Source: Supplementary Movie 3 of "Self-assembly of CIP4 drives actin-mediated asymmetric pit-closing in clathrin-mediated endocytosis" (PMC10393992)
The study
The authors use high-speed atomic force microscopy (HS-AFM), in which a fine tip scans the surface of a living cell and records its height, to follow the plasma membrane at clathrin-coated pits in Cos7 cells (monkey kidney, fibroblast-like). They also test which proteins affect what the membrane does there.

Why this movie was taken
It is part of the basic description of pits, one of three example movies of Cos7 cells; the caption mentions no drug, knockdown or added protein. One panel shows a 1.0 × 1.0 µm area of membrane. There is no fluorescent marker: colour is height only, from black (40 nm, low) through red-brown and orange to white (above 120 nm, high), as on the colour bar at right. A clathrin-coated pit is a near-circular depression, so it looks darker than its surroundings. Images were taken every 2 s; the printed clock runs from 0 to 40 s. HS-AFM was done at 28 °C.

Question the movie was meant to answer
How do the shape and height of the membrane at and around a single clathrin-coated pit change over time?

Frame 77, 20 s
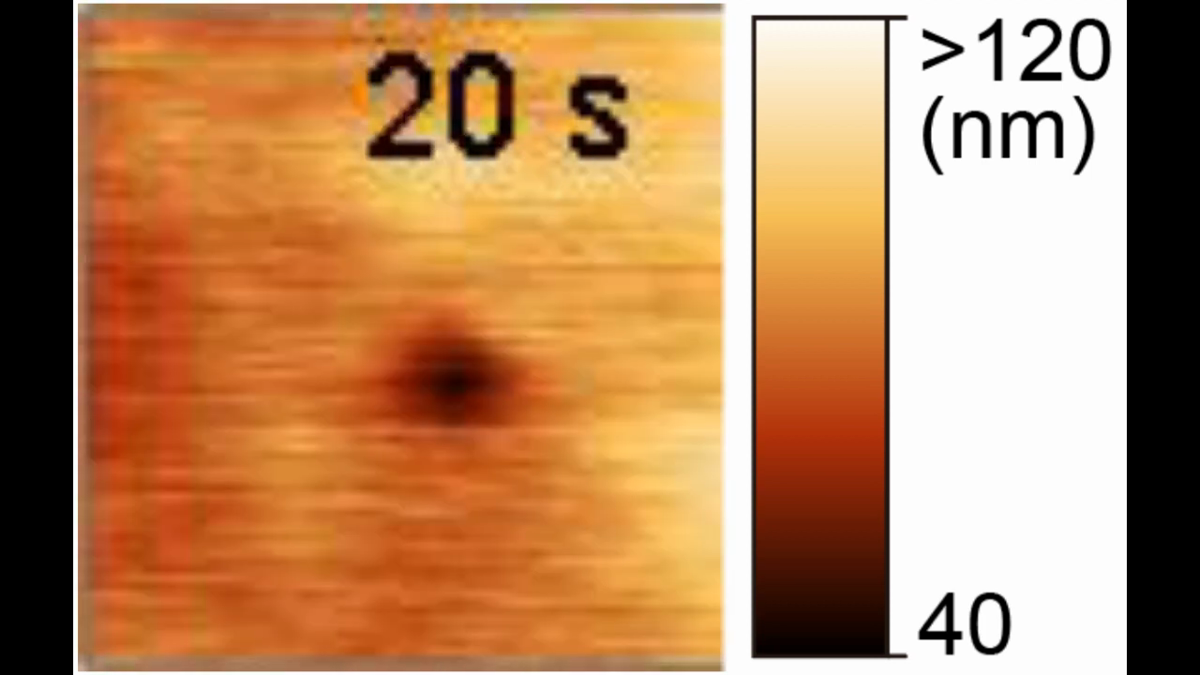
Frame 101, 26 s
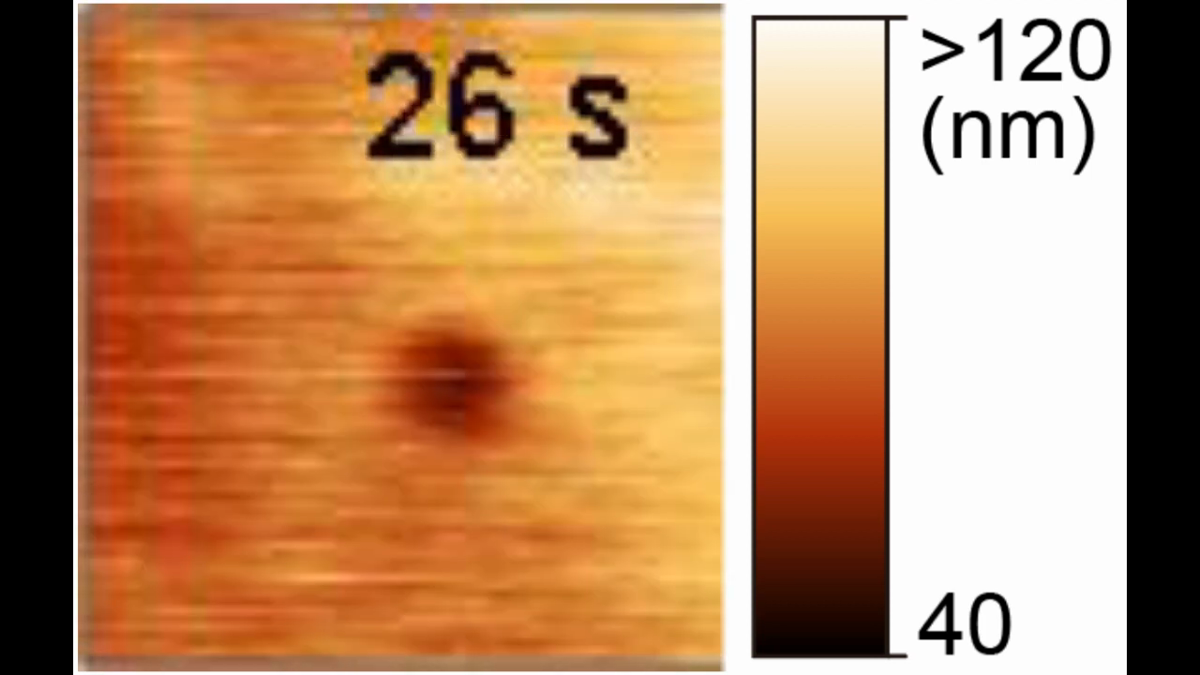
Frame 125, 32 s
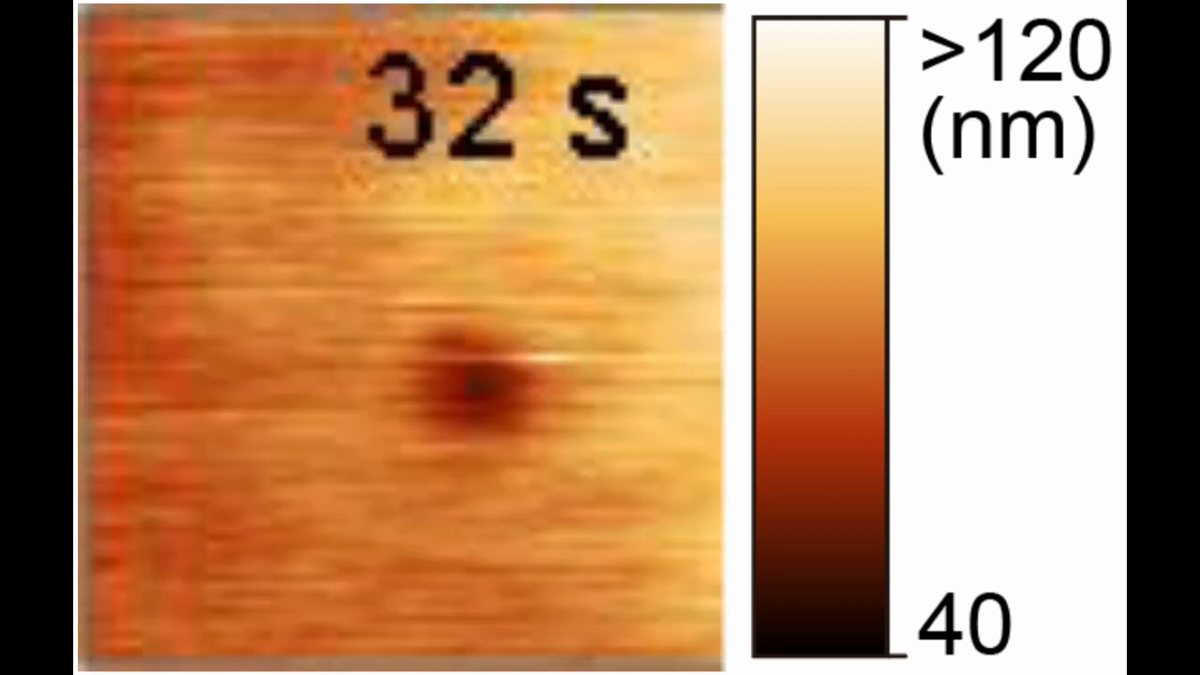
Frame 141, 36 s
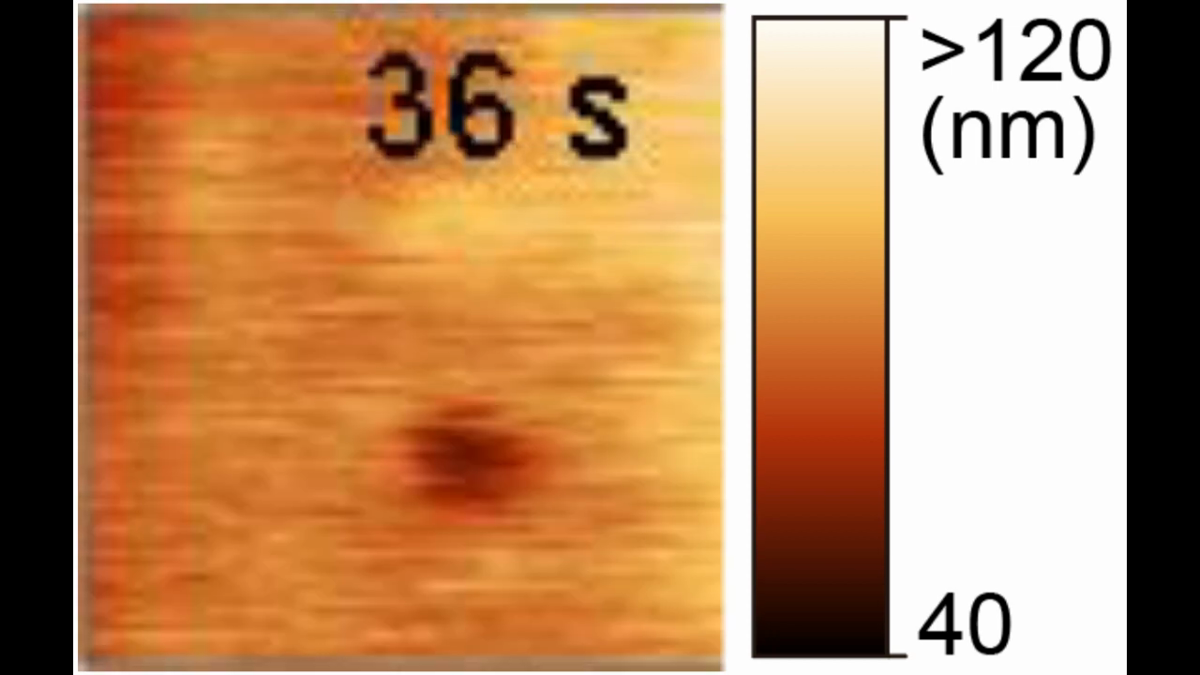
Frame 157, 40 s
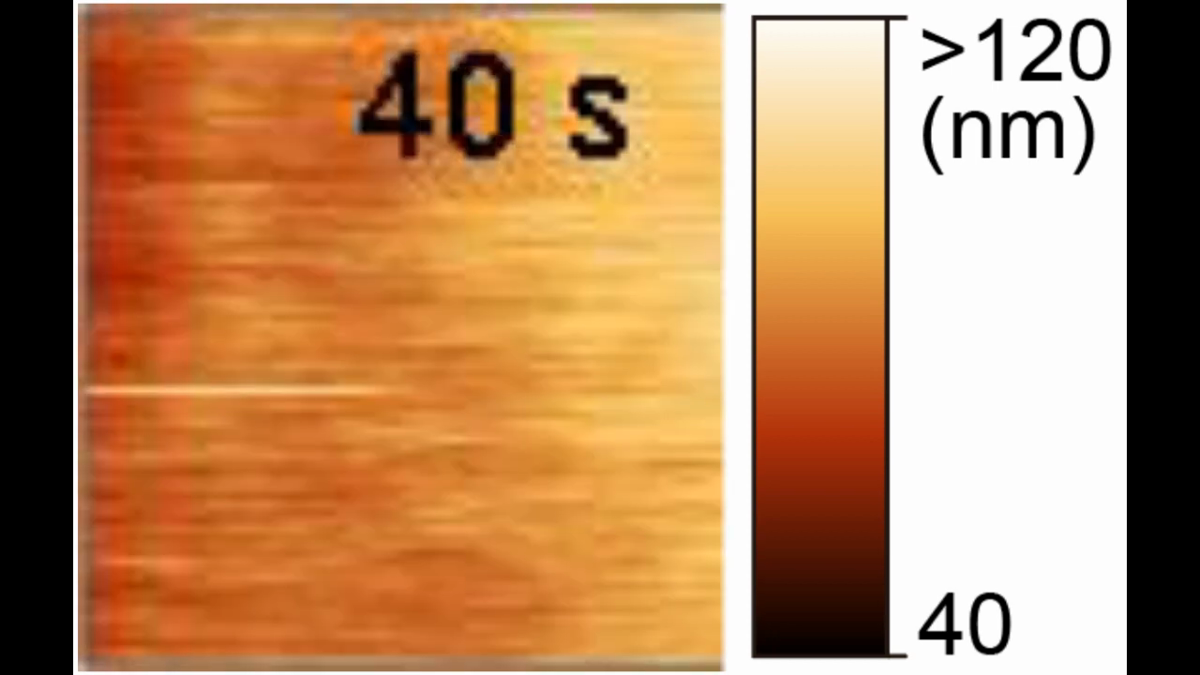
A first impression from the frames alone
An open pit becomes level membrane within one 2 s interval, with no swelling and no small-aperture stage. Frames: at 36 s the depression is still about 25 nm deep with an opening well over 100 nm wide. At 38 s and 40 s the site is level within scan noise, with no cap, scar or dimple. Established knowledge: in other HS-AFM work on Cos7 cells, many pits were capped by a swelling or shrank first, although abrupt closure also occurred. Inference: membrane this wide has to be sealed or flattened in under about 2 s. That would fit a neck already narrow below the visible mouth and then cut, a brief or low actin cap, or an abortive pit whose coat flattened and released its stored membrane. The outer surface would look alike in all three cases, so productive uptake should not be assumed.

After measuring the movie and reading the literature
Pit vanishes between two scans without visible bulge
One wide-open clathrin pit on a monkey kidney cell was gone in the next 2-second height scan with no visible bulge, but the authors chose this movie to illustrate exactly that known minority behaviour, which they call 'undetermined' closing.

A clathrin-coated pit pulls a patch of cell membrane inward and is cut off as a vesicle, so its mouth, seen from outside, must close. The first reader noticed that here the mouth does not shrink or get capped but is absent in the next scan. 

What this one event cannot tell comes first. There is no clathrin, dynamin or cargo signal, so the cause is untested. The background has too few landmarks to exclude drift out of view. Stages lasting under 2 s are invisible. 

The loss itself is real in the pixels, once in one of three movies. The pit was 35.1 ± 2.4 nm deep at 2-34 s, and at 36 s 27.7 nm deep and 164 × 131 nm wide. At 38 and 40 s the site lay +2.6 and -0.6 nm from its surroundings, inside the spread of random sites, with unchanged scan noise. Compact dimples or bumps of 12 nm would nearly always have been found, but a broad bump of 12-16 nm would mostly escape at 38 s. A remnant aperture could also hide: in Movie 2 the same measurement missed it for about three scans, and Movie 3 stops two scans after the loss. 

Nor was the last open scan unchanged. It was about 20% shallower and displaced by 97 nm, and the dent's volume was low in the last two open scans, though similar to the first scan. The mouth did not progressively narrow. 

The other two movies differ, as captioned: a large one-sided bulge in Movie 1, and a shrinking, persistent aperture in Movie 2. 

The paper already reports this and uses this movie to show it. About 10% of pits close without a detectable bulge, even at 2 s per scan. In Supplementary Fig. 1d one of two such pits is wide at -2 s and gone at 0 s; the other shrinks first. The same group's method had shown sudden disappearance earlier, as fast as 3 s. Fig. 6f suggests dynamin-mediated closing when actin is low. 

Ordinary fast closure without a resolvable bulge, probably ending in scission, is the best explanation, but it is inferred. Abrupt loss with a dynamin burst, against slow flattening in a dynamin mutant, supports it from other cells. Against it, this class is short-lived, as failed pits would be, and the paper's frequency plot counts pits opening, not uptake. The reader's caution is fair, but it is not a new finding, and this movie cannot test it.

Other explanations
1. Abortive collapse: about 18%. For: shallower without narrowing at 36 s, shorter lifetime of the class, no marker. Against: only two scans hint at it and the first scan is equally shallow; published flattening was gradual with widening, absent here.
2. Temporary closure or a remnant aperture missed: about 12%. For: in Movie 2 the same measurement scored only -3.0 to -3.3 nm (15 nm scale) at 46-50 s and then -5.8 to -10.4 nm at 52-54 s, so a remnant can hide for about three scans; Movie 3 ends two scans after the loss; re-opening after 10-70 s is published. Against: -2.4 and -2.7 nm here, nothing seen.
3. Brief, or broad and low, bulge: not separable from the best explanation. For: 200 nm wide bumps of 12-16 nm mostly escape at 38 s, and the site mean was +2.6 nm (within the random range). Against: compact bumps of 12 nm or more excluded in the two scans; Movie 1's bulge is large and lasts many scans.
4. Drift out of view or lost tracking: about 10%. For: 97 nm step just before, no usable landmarks. Against: at least 290 nm needed in one scan, three times the largest step; noise and tilt normal.

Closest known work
PMC10393992 (source, opened): same class and same movie; only the sub-2 s wording is missing, and Supplementary Fig. 1d shows it. Nothing is left as new.
PMC5953504 (opened; S5B legend read, image not seen): COS-7 HS-AFM; aperture 'suddenly disappeared' in many cases, some in one 10 s scan, as fast as 3 s at 1 s per scan; also capping, two-step and re-opening. Differs by nominal 2 s against 3 s.
PMC6593877 (opened): ion-conductance microscopy with fluorescence; abrupt loss with wild-type dynamin, slow widening and flattening with R465W. Slower scans, but with the marker lacking here.
PMC7192580 (not opened; listing only): separates abortive coats by clathrin signal, not topography.

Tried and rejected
Lost tracking: not supported, line noise unchanged. Repeated frames: 168 file frames are 21 scans; the small change at frame 129 lies within the 32 s scan. Background registration for drift: failed; in the 34-36 s comparison the pit moved 97 nm while the background gave near zero. First decoding script crashed. Dimple detection checked by injection and on Movie 2, where it missed the remnant for about three scans. Bump injection: compact bumps found, broad low ones missed. My earlier use of unchanged CME frequency as support for uptake was dropped: it counts pits opening. The original ion-conductance paper on pit closure was not returned.

